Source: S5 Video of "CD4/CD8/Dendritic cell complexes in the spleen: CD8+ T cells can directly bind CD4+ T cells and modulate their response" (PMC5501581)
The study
The authors image the exposed spleen of living, anaesthetised mice by two-photon microscopy to look at the earliest encounters between naïve T cells and dendritic cells (DCs) that carry the antigen the T cells recognise. Hosts are irradiated female Rag2-/- mice given GFP+ bone marrow from male Rag2-/- donors, so the new GFP+ DCs carry the male antigen. About 3.5 days later they receive CD4+ and CD8+ T cells, both with receptors specific for the male antigen.

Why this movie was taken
It follows a small group of cells in the splenic red pulp, 4–6 h after T cell transfer. Red: CD8+ T cells (DsRed), two of interest. Blue: CD4+ T cell (CellTrace Violet dye), one of interest. Green: antigen-bearing DC (GFP). White dots and lines: cell tracks. Single panel; z-stacks (typically 21 planes) collapsed to a maximum projection, one per 60 s; printed clock 0 to 1 h 23 min. Scale bar 20 µm.

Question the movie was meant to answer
How do these T cells and the DC move relative to one another, and which cells, if any, touch, and for how long?

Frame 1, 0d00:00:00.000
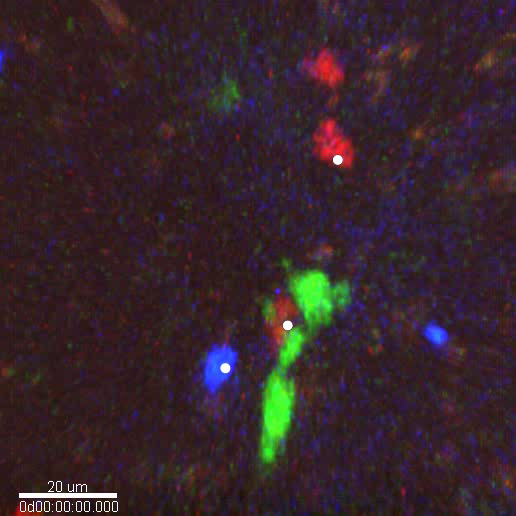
In the splenic red pulp, a GFP+ DC carrying male antigen may be meeting naïve CD4+ and CD8+ T cells that can both recognise it. T cells reach the red pulp from blood, and from other work most are known to move on to the white-pulp T zones. There, they crawl over DCs and slow or stop when their receptors find peptide, on MHC class II for CD4+ cells and class I for CD8+ cells. If both bind the same DC, the CD4+ cell can license it through CD40L–CD40 and so help the CD8+ cell. The experiment asks whether such encounters already form in the red pulp 4–6 h after transfer, and how long they last.

At the start, one tracked CD8+ cell already lies against the DC, in the hollow beside its waist, with a fainter GFP+ patch on its far side that may be a DC process around it. Contact is likely but unproven, because the projection collapses depth. The DC spans about 40 µm and is probably one stretched cell, though two abutting cells could look similar. The tracked CD4+ cell is several micrometres from both, and the second tracked CD8+ cell is about 20 µm from the DC, so neither appears engaged. One frame cannot show who is moving or when the first contact began.

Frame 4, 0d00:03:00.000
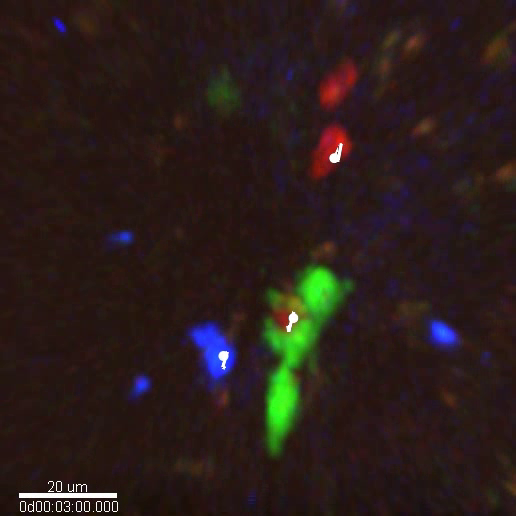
The DC appears to be remodelling around the CD8+ cell already lodged at its waist. Over three minutes, GFP+ material spreads along the cell's lower flank and overlaps its upper part, so the DsRed area left uncovered shrinks. Extending DC processes would enlarge the membrane available for receptors to sample, though either cell rolling in depth could look similar in projection. The DC is clearly active: a process at its upper end lengthens within one minute and is withdrawn by the next.

The CD8+ cell shifts only about 2 µm, largely along with its neighbours, so much of that is probably tissue drift. Naïve T cells in T zones typically crawl around 10 µm/min, yet the second CD8+ cell and the CD4+ cell, both apart from the DC, also stay nearly in place while changing shape. Slowness alone therefore does not prove antigen recognition. The CD4+ cell gains a lobe facing away from the DC, either a protrusion or a second cell joining it, and a gap of about 6 µm remains.

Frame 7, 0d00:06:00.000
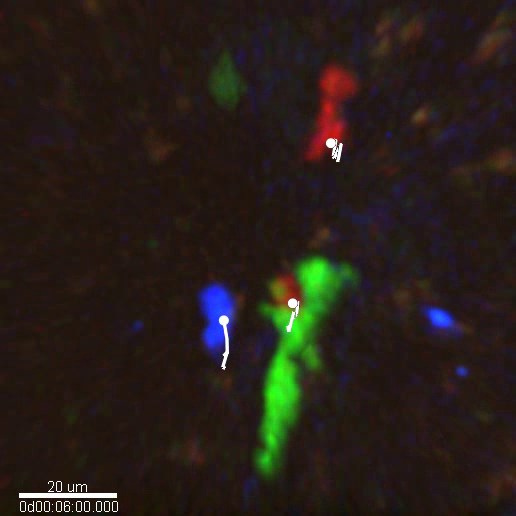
The CD4+ cell has begun to crawl, but past the DC rather than onto it. It lengthens a narrow lobe by 5 min, and the cell body then appears to squeeze into it, leaving a smaller rear lobe. This is typical amoeboid motility, and it favours one cell over two. It advances about 7 µm, of which about 3 µm is drift shared by unengaged neighbours, and still lies about 5 µm from the DC.

The DC stretches from about 40 to 46 µm, its lower end probing against the drift while a short process appears on the side opposite the CD8+ cell. Its waist fills in, which supports a single cell. The adjacent CD8+ cell moves only with the drift, as expected if it stays attached. However, GFP+ cover on its far side recedes after 4 min, so the wrapping suggested earlier was at most transient.

The second CD8+ cell reaches its DsRed+ neighbour, in contact or overlapping in depth, and remains about 20 µm from the DC.

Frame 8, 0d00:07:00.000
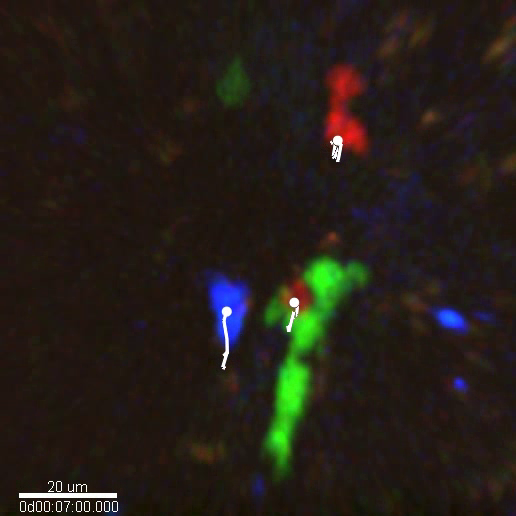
The CD8+ cell stays lodged against the DC while the DC membrane around it keeps being reworked. T cell and DC both shift about 2 µm in the same direction as unengaged neighbours, so this is mostly tissue drift and their relative position holds, as expected for an attached pair. The short GFP+ spur below the CD8+ cell becomes a fuller lobe along its far side, so the cell again looks cradled, though contact in depth remains unproven. Elsewhere the DC withdraws the process opposite the CD8+ cell, and its waist narrows again, which weakens my earlier argument that it is a single cell.

The CD4+ cell draws its two lobes into a wedge, broad in front and tapered behind, consistent with actomyosin contraction pulling up the rear. Its gap to the DC lobe shrinks from about 5 to 3 µm as both bulge towards each other, but they do not visibly touch.

The second CD8+ cell swaps its lower protrusion from one side to the other without net progress, probing in place far from the DC.

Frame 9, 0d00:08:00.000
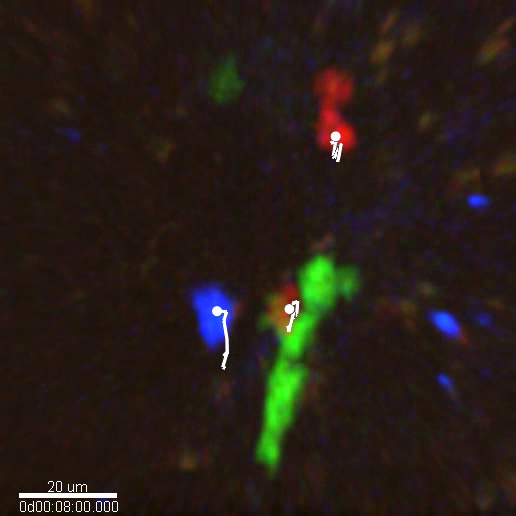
The CD8+ cell stays at the DC, and their overlap seems to grow. DsRed spreads down along the DC's flank into the space held by the GFP+ lobe a minute ago, and much of that area now carries both signals, with only a small GFP+ tip beyond it. Either the T cell is spreading over the DC process or the process is folding across it; both would enlarge the interface, but stacking in depth could look the same. The cell slips only about 1 µm along the DC, so the pair holds.

The CD4+ cell has paused. Its sideways step of about 2 µm matches the shift of the DC and unengaged cells, so the bend in its track is tissue drift, not a turn. It keeps its wedge shape, but the gap to the DC lobe reopens from about 3 to 5 µm, mainly because the lobe shortens. The earlier narrowing therefore did not lead to contact.

The second CD8+ cell pulls in its lower protrusion and rounds up beside its neighbour, still far from the DC.

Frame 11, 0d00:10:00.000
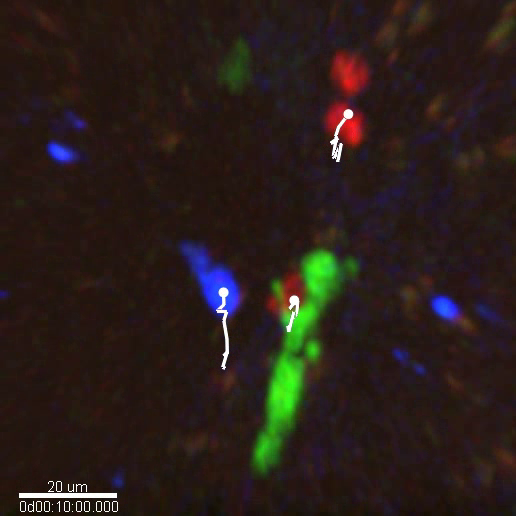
The CD8+ cell still holds at the DC, and a slender GFP+ process now seems to lie across it. Last interval's broad mixed signal resolves by 9 min into separate patches, and by 10 min a narrow GFP+ strip has DsRed on both sides. That favours the folding process over the T cell spreading, and the apparent growth in overlap did not last. T cell and DC waist stay together while the tissue drifts 2–4 µm.

The DC also pulls its upper side process back to a small knob and pushes out a bud at the waist, opposite the T cell, so its remodelling is not confined to the contact.

The CD4+ cell resumes crawling: it extends a thin lobe away from the DC and draws in its rear. Most of its 4 µm track step is drift, and the gap remains 5–6 µm, so there is no sign of attraction yet.

The second CD8+ cell separates from its DsRed+ neighbour, so that association was brief. It remains about 20 µm from the DC.

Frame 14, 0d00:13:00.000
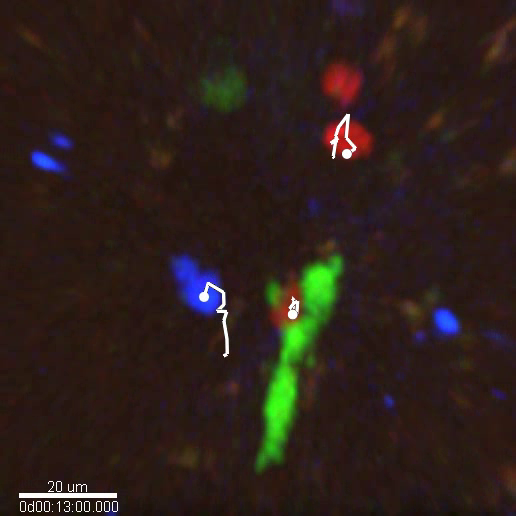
The CD4+ cell is moving away from the DC while the first CD8+ cell stays put. After a long, thin lobe at 11 min, the CD4+ body shortens and thickens by 12 min, then puts out a lobe on the same side: another round of amoeboid crawling. Its gap to the DC–CD8+ pair widens from about 6 to 9 µm. It makes only about 1 µm/min beyond drift, but passing this close has not drawn it in.

The CD8+ cell's roughly 3 µm step matches the drift, so it holds. At 11 min the GFP+ strip across it joins the DC trunk in a Y, which supports a real DC branch with the T cell in its fork. The branch then shortens to a stump on the cell's outer flank, so the embrace is again dynamic.

The DC contracts to about 40 µm, then restretches to about 46 µm with new tips at both ends, while its waist bud dwindles.

The second CD8+ cell bends and recompacts, still about 20 µm away; much of its long track excursion reflects shape change and drift.

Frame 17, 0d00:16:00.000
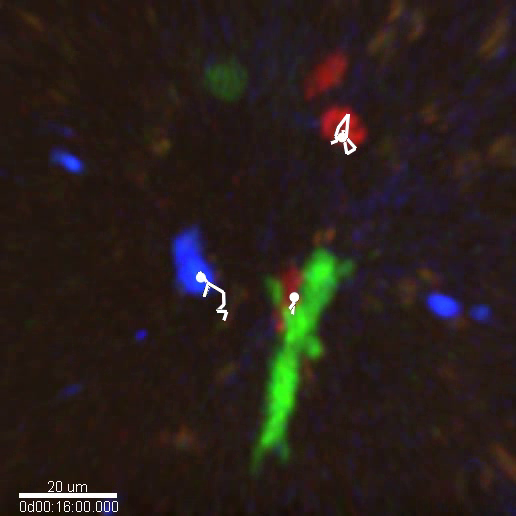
The first CD8+ cell remains docked, now stretched within a fork of the DC. Its DsRed body narrows between trunk and side branch, with a small tail trailing down the DC flank by 15 min. The branch, a separate-looking stump at 13–14 min, is joined to the trunk again by 16 min and seems to cross between the cell's body and tail. A gripping DC, or a T cell moulding itself into the cleft, could produce this. The cell's 3 µm step is only slightly more than the 2–3 µm drift, so apparent attachment now spans 16 min.

The DC keeps remodelling: its waist bud regrows by 14 min and persists, its upper end rounds and then sprouts a faint side process, and its lower tip forks. The waist narrows at 14 min and refills by 15 min, again favouring one cell.

The CD4+ cell fills its leading lobe and becomes a bent cylinder, but gains only about 2 µm beyond drift. It has slowed about 10 µm from the DC, so contact cannot explain the slowing.

The second CD8+ cell rounds up, still about 20 µm away.

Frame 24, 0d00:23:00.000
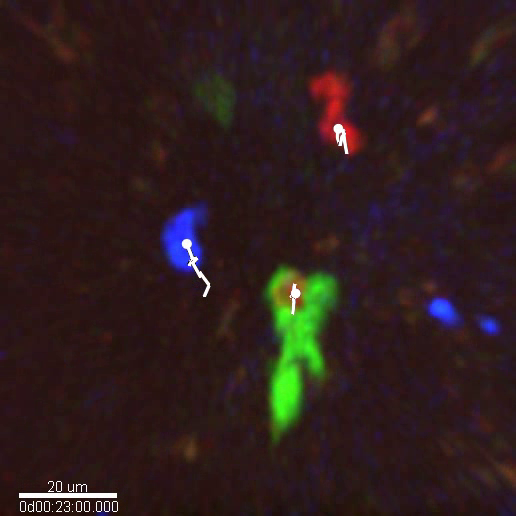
The DC now encloses the docked CD8+ cell more completely and for longer than before. By 18 min the T cell has drawn in its tail and sits rounded in the open fork. By 20 min the side branch has extended up its outer flank, and from 21 min GFP+ membrane rims its far side and top, with mixed signal over its body. This persists to 23 min, unlike the earlier brief embraces. Actin-driven DC processes probably build this pocket, enlarging the interface, though overlap in depth or early engulfment could look similar. The T cell moves under 1 µm net, so apparent association now spans 23 min.

Meanwhile the DC shortens from about 44 to 34 µm, largely by retracting its lower end. Its upper end also draws down by about 4 µm, so the T cell is left nearer that end than the waist. The waist bud becomes a pointed process. The sharp waist keeps two abutting cells possible.

The CD4+ cell lengthens, stalls from 20 to 22 min, then extends a curved lobe; its gap widens to about 14 µm. The second CD8+ cell rejoins its neighbour, or overlaps it, still clear of the DC.

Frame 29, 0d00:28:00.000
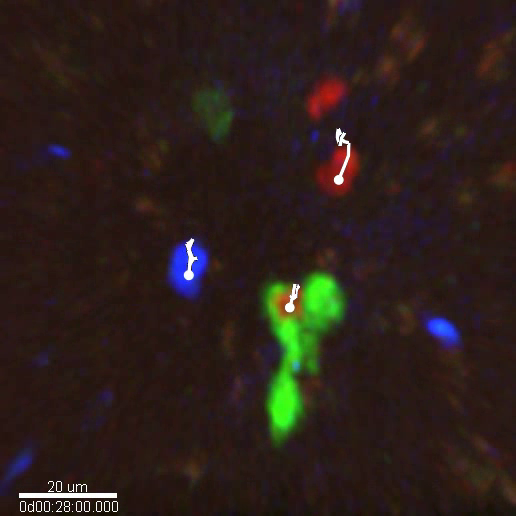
The DC pocket around the docked CD8+ cell proves reversible. By 24 min the GFP+ rim over its top opens, and at 25–26 min the T cell sits exposed in an open cup, bulging slightly from its mouth. A GFP+ rim then returns along the flank facing the CD4+ cell by 27–28 min, while the opposite DC arm swells into a rounded lobe. This argues against early engulfment and for a held contact under continual remodelling. The T cell's 3 µm shift matches the drift, so apparent association reaches 28 min.

The second CD8+ cell has started crawling toward the DC. It parts from its neighbour at 24 min, extends a pointed lobe downward, and advances about 4 µm beyond drift, narrowing its gap from about 23 to 16 µm. Chance or chemokine guidance could explain this.

The CD4+ cell retracts its curved lobe, rounds up, then reverses by about 3 µm beyond drift. Its gap falls to about 12 µm, so it has not simply left.

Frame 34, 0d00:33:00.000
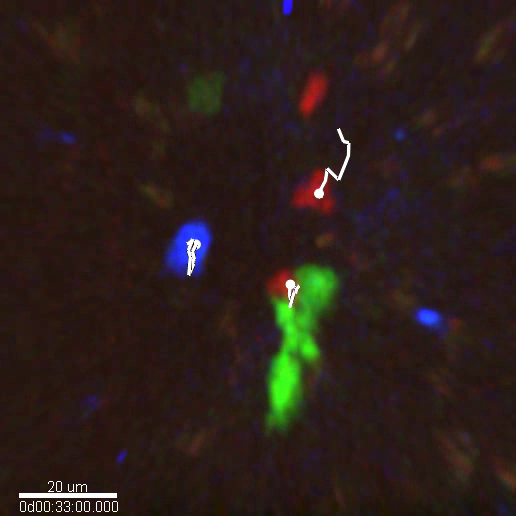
The DC has let go of most of its grip on the first CD8+ cell, yet the cell stays. The arm on the side facing the CD4+ cell still rims it at 29 min, shortens at 30 and is gone by 31 min. The T cell is then left bulging from the cleft, against the arm's base and the opposite lobe. Enclosure is therefore not needed to hold it; receptor and integrin adhesion probably do. It shifts only 1–2 µm beyond the 2–3 µm drift, so apparent association reaches 33 min.

The second CD8+ cell keeps coming. After a brief retreat at 29 min, it extends toward the DC and by 33 min has a broad front with two short lobes, as if probing. It gains 6–8 µm beyond drift, closing the gap from 16 to about 10 µm. This persistence strengthens, but does not prove, directed approach.

The CD4+ cell shifts about 2 µm away from the DC again, undoing most of its last advance. It lies about 13 µm from the docked CD8+ cell, and its gap to the DC itself grows from 12 to about 15 µm, partly because the arm on that side has withdrawn. This is local wandering, not approach.

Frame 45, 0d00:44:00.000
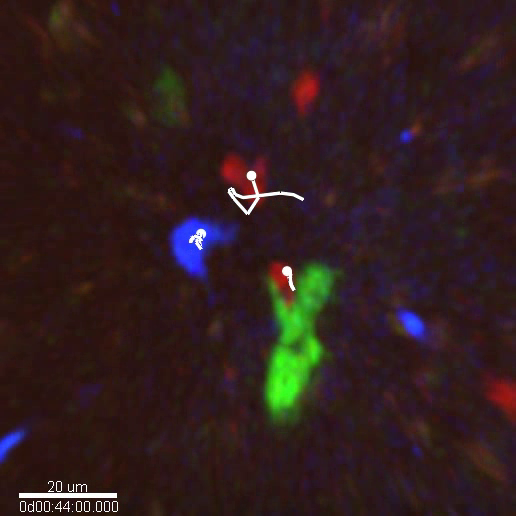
The second CD8+ cell breaks off its approach to the DC, which weakens my earlier case for directed approach. From 33 to 37 min it crawls about 15 µm sideways toward the CD4+ cell, slows and reshapes within about 1–3 µm of it, turns back toward the DC by 42 min, then retreats with two lobes by 44 min. It never comes visibly closer than about 9 µm to the DC. Its speed, near 4 µm/min, shows that red-pulp T cells here can move. That makes the first CD8+ cell's stillness only mildly informative, because elsewhere most red-pulp T cells are rounded and immotile without any such contact (PMC7237890).

That cell remains docked, so apparent association reaches 44 min. The DC regrows its side arm: mixed signal covers the T cell at 35 min, then by 37 min it sits in an open V. It becomes a wedge tapering into the cleft, probably maintaining adhesion as the arms move; its dip at 42 min is mostly drift.

The CD4+ cell stays local, growing a tail and then a second lobe toward the DC side. A gap of about 10 µm remains, so this looks like probing without contact.

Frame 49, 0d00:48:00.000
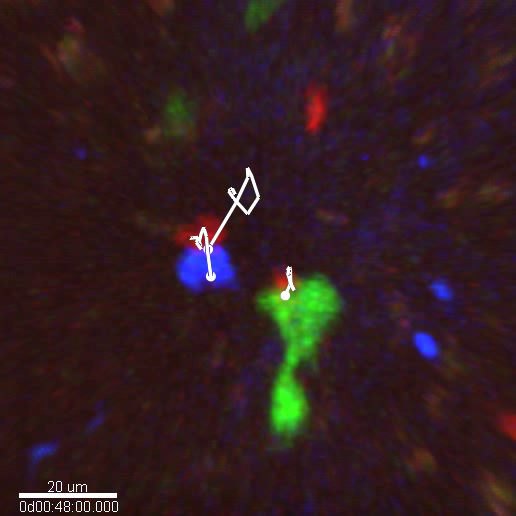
The second CD8+ cell switches from probing to rapid crawling and reaches the CD4+ cell, not the DC. It holds two lobes until 46 min, then narrows and covers about 15 µm beyond drift, over half of it in the last minute. DsRed now caps the CD4+ cell, so they touch or overlap in depth. Crossing paths or a shared chemokine cue could explain this; neither shows a direct signal between them.

The CD4+ cell extends its lobe toward the DC by 47 min, then contracts into a compact body. It hardly crawls: its body gains only 1–2 µm beyond a drift of 4–5 µm. Its gap to the DC nevertheless falls from about 11 to 4 µm, first through its own lobe and then because a DC arm spreads toward it. They do not visibly touch.

The DC closes its cup: GFP+ signal fills the open V by 48 min, leaving only the first CD8+ cell's outer end exposed, while the DC's waist thins and its bud disappears. That T cell's 5 µm track step matches the drift, so apparent association reaches 48 min.

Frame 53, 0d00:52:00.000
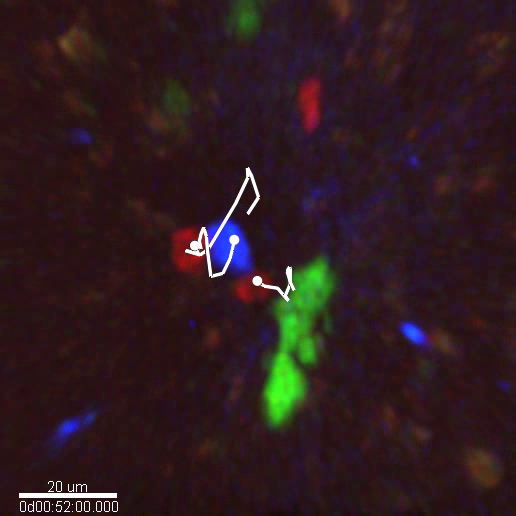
The first CD8+ cell is leaving the cleft that held it, after about 50 min of apparent association with the DC. At 49 min the DC's cup reopens, with mixed signal between its arms. By 50 min the arm facing the CD4+ cell is gone and DsRed emerges along that flank, and by 52 min the T cell lies outside, across a gap of at most 1–2 µm. It moves 5–6 µm beyond drift. Weakened adhesion, arm retraction or pull-away by the DC's upper body, which narrows and tilts, could release it; a thin tether may remain. Its exit with the arm suggests the DC's grip mattered more than I argued at 33 min.

The departing cell now meets the CD4+ cell, which tapers toward it and touches or overlaps it by 51–52 min. The CD4+ cell came within about 2 µm of the DC arm at 49 min, but the gap reopened to 6–7 µm once that arm withdrew, so three-cell help is unproven. The second CD8+ cell slides around the CD4+ cell and stays beside it, making their meeting longer than a simple crossing.

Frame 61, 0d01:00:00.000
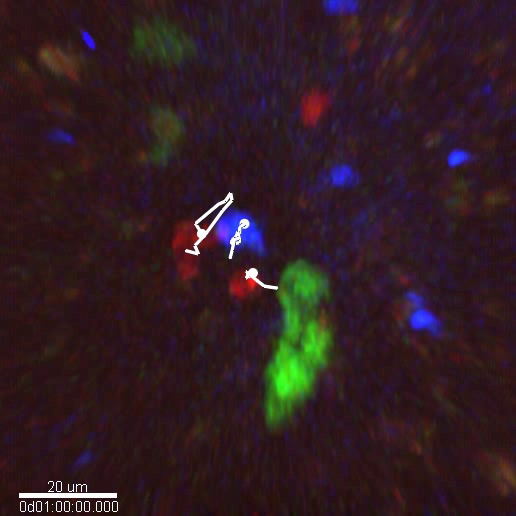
The first CD8+ cell has now separated from the DC but does not crawl far. It shifts 2–3 µm beyond drift by 54 min and then hardly moves, with a dark gap of 2–4 µm and no visible tether. Its stillness therefore did not depend on attachment alone, which weakens my 44 min argument further. It may still be responding to antigen signals, or simply be paused.

The CD4+ cell keeps its tapered end against this CD8+ cell until about 59 min. At 60 min it appears drawn up and away, about 4 µm off, but only in this one stack, which is smeared by tissue movement. Apparent contact has so far lasted roughly 8 min, and the CD4+ cell still does not visibly reach the DC.

The second CD8+ cell crawls around the CD4+ cell, about 12 µm over its far end by 55 min, then back by 59 min, and curves along its flank by 60 min. Repeated return suggests retention, though shared cues or confinement could explain it. CD4+ and CD8+ T cells also touch and slide over one another in the study's antigen-free movie, so such clustering does not by itself show a response to antigen.

The DC rounds its upper end, and its regrown waist lobe lies closer to the trunk by 60 min.

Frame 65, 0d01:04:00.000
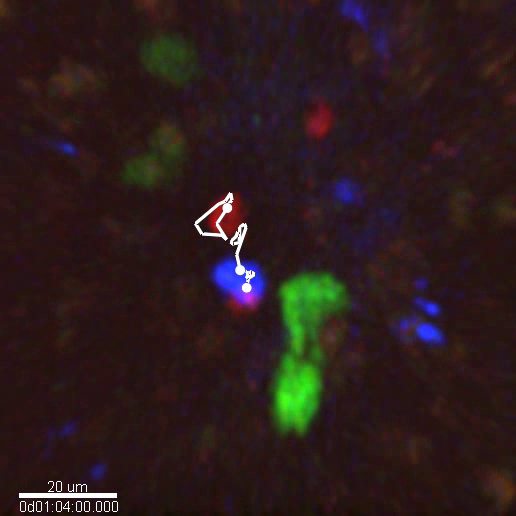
The CD4+ cell comes back to the first CD8+ cell, so any parting at 60 min was momentary. It reaches down to it by 61 min, then its body surges about 5 µm within a minute, giving an elongated cell whose front overlaps the CD8+ cell by 62 min. By 64 min it has rounded up over it, with mixed signal persisting at the front. The CD8+ cell itself moves only with the roughly 3 µm drift, so the CD4+ cell made the approach. T cell–T cell adhesion or a cue from the nearby DC could draw it back, though overlap in depth remains possible. The CD4+ cell's front passes within about 1–2 µm of the DC at 62 min, but by 64 min both cells lie about 2–4 µm from it, so direct CD4+–DC help is still not shown.

The second CD8+ cell follows the CD4+ cell's rear until 63 min, so all three briefly form a chain, then turns back and leaves a gap of about 3 µm by 64 min.

The DC withdraws its waist lobe, leaving a narrow stalk, and extends its upper end away from the T cells.

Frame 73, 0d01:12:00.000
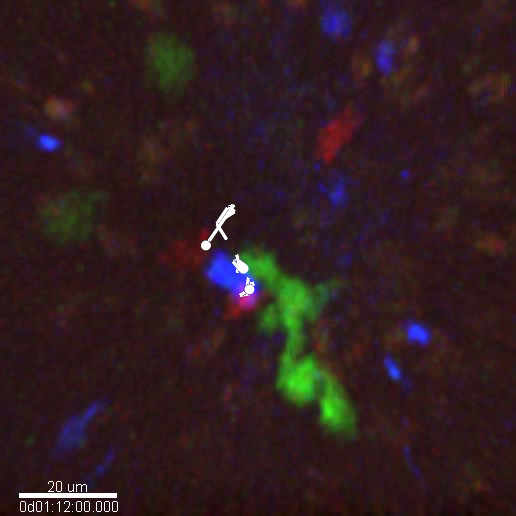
The DC now reaches back to the T cell pair, producing the first apparent three-cell contact with the CD4+ cell. Its rounded upper end becomes a wedge pointing at the pair by 68 min, when its edge meets or nearly meets the CD4+ cell and lies within about 1 µm of the first CD8+ cell. By 70–71 min it has split into two processes: one runs along the CD4+ cell's flank, and a shorter lobe stays within about 1–2 µm of the first CD8+ cell. Both persist at 72 min. The T cells hardly move, so the DC closed the gap, probably by actin-driven extension. This would allow CD40L–CD40 licensing, but signalling is not shown and depth is collapsed.

The longer process also brings the DC closest yet to the second CD8+ cell. Its tip lies about 2 µm from that cell at 70 min, without visible contact. The cell lingers, then stretches past the CD4+ cell and moves about 8–10 µm in the last minute to its far side.

The CD4+ cell changes shape but stays over the first CD8+ cell, extending their overlap to about 10 min.

The DC also elongates at its lower end by 72 min. A dark cleft at its waist around 68–69 min keeps two cells possible.

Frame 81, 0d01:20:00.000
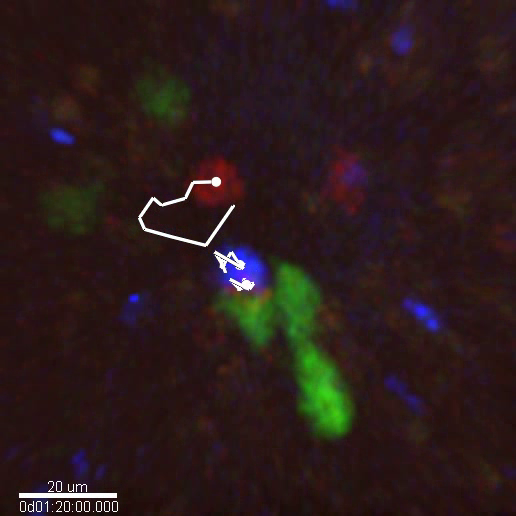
The DC turns its brief touch into renewed engagement with both T cells, reaching beneath them to the first CD8+ cell as well as along the CD4+ cell's flank. Its upper process still lies along the CD4+ cell at 73 min, withdraws by 75 min and touches again at 76–78 min, then leaves a gap of 1–2 µm at 79 min. By 78 min a GFP+ lobe already lies under the pair, and by 80 min it broadens, with mixed signal where the CD8+ cell is pressed between it and the CD4+ cell. So the CD8+ cell probably regains overlapping DC contact after roughly 27 min, having lain within about 1–2 µm of a DC process since 72 min. This could support CD4+ help, but signalling is not shown; a dark cleft beside the lobe leaves a second GFP+ cell or overlap in depth possible.

The CD4+ cell rounds up over the CD8+ cell and stays, extending their apparent contact to about 18 min.

The second CD8+ cell leaves by 74–75 min, loops back, and rounds up about 8 µm away, so its retention is loose.

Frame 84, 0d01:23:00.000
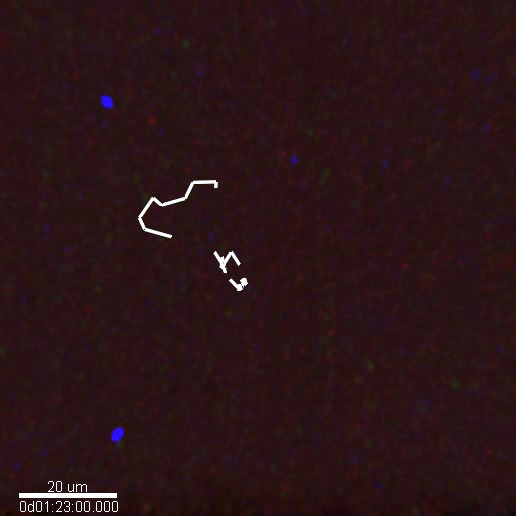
The three-cell group holds together for one more minute, and then the imaged volume loses it, so the end of the movie is not a biological separation. At 81 min the CD4+ cell lies elongated along the DC's flank with a GFP+ process beside its upper part, and mixed signal shows the first CD8+ cell still overlapping it. Their apparent contact therefore reaches about 19 min, with the DC still at the pair. The second CD8+ cell stretches toward them, but jagged cell edges and similarly smeared neighbours suggest tissue movement during the stack, so I would not read these elongations as crawling or DC extension.

By 82 min different cells fill the field, and by 83 min almost all signal is gone. Engaged and unengaged cells disappear together, which points to the spleen shifting, probably with the animal, rather than to migration or death. How long the renewed DC contact lasts, and whether CD4+ help follows, stays unknown.

